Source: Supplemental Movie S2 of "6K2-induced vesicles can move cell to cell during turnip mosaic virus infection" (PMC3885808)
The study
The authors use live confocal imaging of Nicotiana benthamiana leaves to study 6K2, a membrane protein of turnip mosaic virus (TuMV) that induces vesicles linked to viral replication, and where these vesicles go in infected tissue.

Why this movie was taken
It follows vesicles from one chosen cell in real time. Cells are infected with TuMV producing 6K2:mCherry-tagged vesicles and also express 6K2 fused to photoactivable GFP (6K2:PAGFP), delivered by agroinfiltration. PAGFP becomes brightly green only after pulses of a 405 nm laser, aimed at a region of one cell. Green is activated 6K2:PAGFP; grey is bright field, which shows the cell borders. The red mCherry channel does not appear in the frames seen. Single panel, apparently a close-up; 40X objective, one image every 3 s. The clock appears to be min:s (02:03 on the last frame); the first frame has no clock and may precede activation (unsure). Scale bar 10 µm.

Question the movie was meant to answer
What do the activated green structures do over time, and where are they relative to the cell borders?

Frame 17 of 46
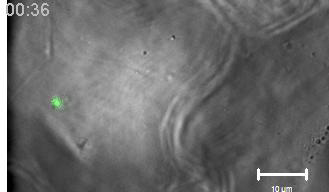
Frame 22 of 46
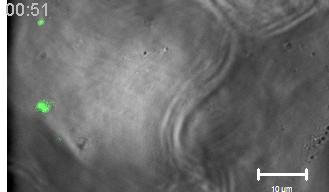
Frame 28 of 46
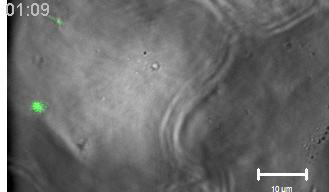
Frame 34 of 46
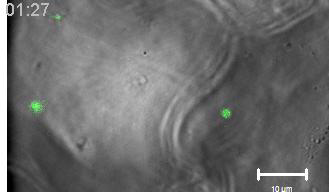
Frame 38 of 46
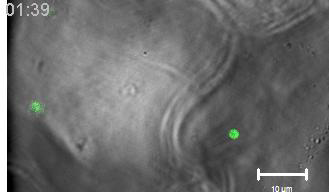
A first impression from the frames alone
A pale body with a small companion waits within the wall's image for about 9 s before one emerges. Seen: a pale body sits in the wall's outer band at 00:57–01:06 with a smaller companion about 2 µm away (recorded in the notes). Both are gone at 01:09, when a pale body appears about 2 µm away on the neighbour's edge. Known: an ordinary plasmodesma is far narrower than a body this size. Inference: the pause could be docking or slow passage at a wall site, regrouping of small units, or an organelle lying against a slanted wall. If it really is in the wall, a micrometre-scale object at a border is unexplained.

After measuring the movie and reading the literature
Virus-vesicle candidate pauses over a cell wall
In one event, a pale two-spot body sat still for about 9 seconds over the image of a plant cell wall, then moved into view over the neighbouring cell and glowed with the viral vesicle tag, but the movie cannot show whether it was inside the wall or above or below it.

The test that would settle this, the depth of the body relative to the wall, cannot be run: there is no z-stack, wall stain or plasmodesma marker. The evidence is one event in one movie, and the other movie has no crossing to compare.

What is seen: a pale body appears in the outer bright band of the wavy wall at 57 s and stays in place to 66 s, with a second spot 1.7-2.2 um away. In two frames it is the strongest blob along that band in the whole movie; the second spot is no stronger than ordinary fringe flicker, and is credible mainly because it persists. The image did not shift or refocus.

The description needs one correction. The body is not replaced at 69 s. Both spots advance 1.1-1.3 um toward the neighbour and draw closer, from 1.71 to about 1.3 um; from 72 s there is one spot. The path across the wall image is continuous and ends in a body that turns green at 81-84 s. This is the object that the authors follow.

Two measurements go against a special stop at the wall. Near-stops occur in both cells, and three slow steps in a row arise in 12% of shuffled tracks. And green is absent also at 72-78 s, when the body is already clear of the wall, so missing green reflects the focal plane or display clipping, not the wall. Bright field does not give depth (established); a body in cytoplasm above or below a slanted wall could look the same (inference). An intact body this large does not fit an ordinary plasmodesma (established).

The link to the activated cell is also untested here. The incoming body is lost at 48-54 s; along the 6 um to the wall site the strongest signal is no better than in frames without it. A neighbour-side origin remains possible, though the activation outline ends inside the source lobe and the authors' calnexin control stayed in its cell 10 of 10 times.

The paper reports the crossing, the loss of focus and the partial bright-field view, and Fig. 5B marks the body at 72 s. Fig. 1C-E shows vesicles at plasmodesmata and in the wall space. Only the 9 s stop and the two-spot form are unreported. They are a detail of a published event, with cause and place unknown.

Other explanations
(1) The body was on the neighbour's side all along and did not come from the activated cell, about 18%. For: the incoming body is last found at (188,86) in frame 20; in frames 21-23 the best score in the corridor to the wall site is 5.5-6.1, no better than frames without the body (5.1-15.3), so the 6 um link is untested. Faint pale patches lie on the neighbour side at (223-226,94-97) in frames 18-20, scores 7.2-8.1, while the incoming body is still in the source cell. Against: such scores occur elsewhere in the neighbour (8.3, frame 7); activation outline ends in the source lobe; calnexin controls stayed in the target cell in 10 of 10. (2) Docking at, or slow passage through, a wall site, about 13%. For: position, longest stop there, exit across the wall; 24/39 infected versus 0/30 uninfected cells with crossing. Against: stop not exceptional; no marker or depth; a micrometre-scale body does not fit an ordinary plasmodesma (established). (3) Two units regrouping, about 8%. For: spacing narrows 2.15 to 1.71 to about 1.3 um, then one spot. Against: fringes and focus changes can do the same. (4) Fringe flicker or compression only, about 3%: for, flicker reaches 9-11; against, persistence and continuous exit to a green body.

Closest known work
Nearest: PMC3885808, the source (opened, full text and all figures): same vesicle and crossing, followed in bright field, plus still images of vesicles at plasmodesmata and in the wall space. Left as new: only the timing of one stop of about 9 s and its two-spot look. PMC11861069 (opened at passages): cites Kawakami et al. 2004 for TMV bodies aligned with plasmodesmata; same kind of border association, other virus. PMC11481689 (opened at passages): holds potyviral passage through conical structures to be highly likely as virions, a competing view. PMC13583387 (opened at passages): cites the source for vesicles mobile between cells. PMC9504206 (opened, reference hits only). PMC12052393 (opened, no match). PMC2891837 (abstract only).

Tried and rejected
Stage drift or focus jump: rejected. Body replaced by another at 69 s: rejected by continuous kymograph and advance of both spots. Wall-specific stop: tested by shuffling steps, not supported (12%; steps are not independent, so this is a rough test). Tracking through frames 21-23: tested, no signal above control frames. Neighbour-side patch before arrival: within false-positive level. Two-spot form as general defocus: not seen in other bright-field-only frames. Dim green at the wall: none, but the green layer appears clipped to zero, so dim signal cannot be excluded. Frame-28 spacing of 1.79 um in a check: edge-of-window value, withdrawn. Per-pixel z-scores in a check: unreliable, not used. Searches for extracellular or paramural TuMV vesicles: no closer match.

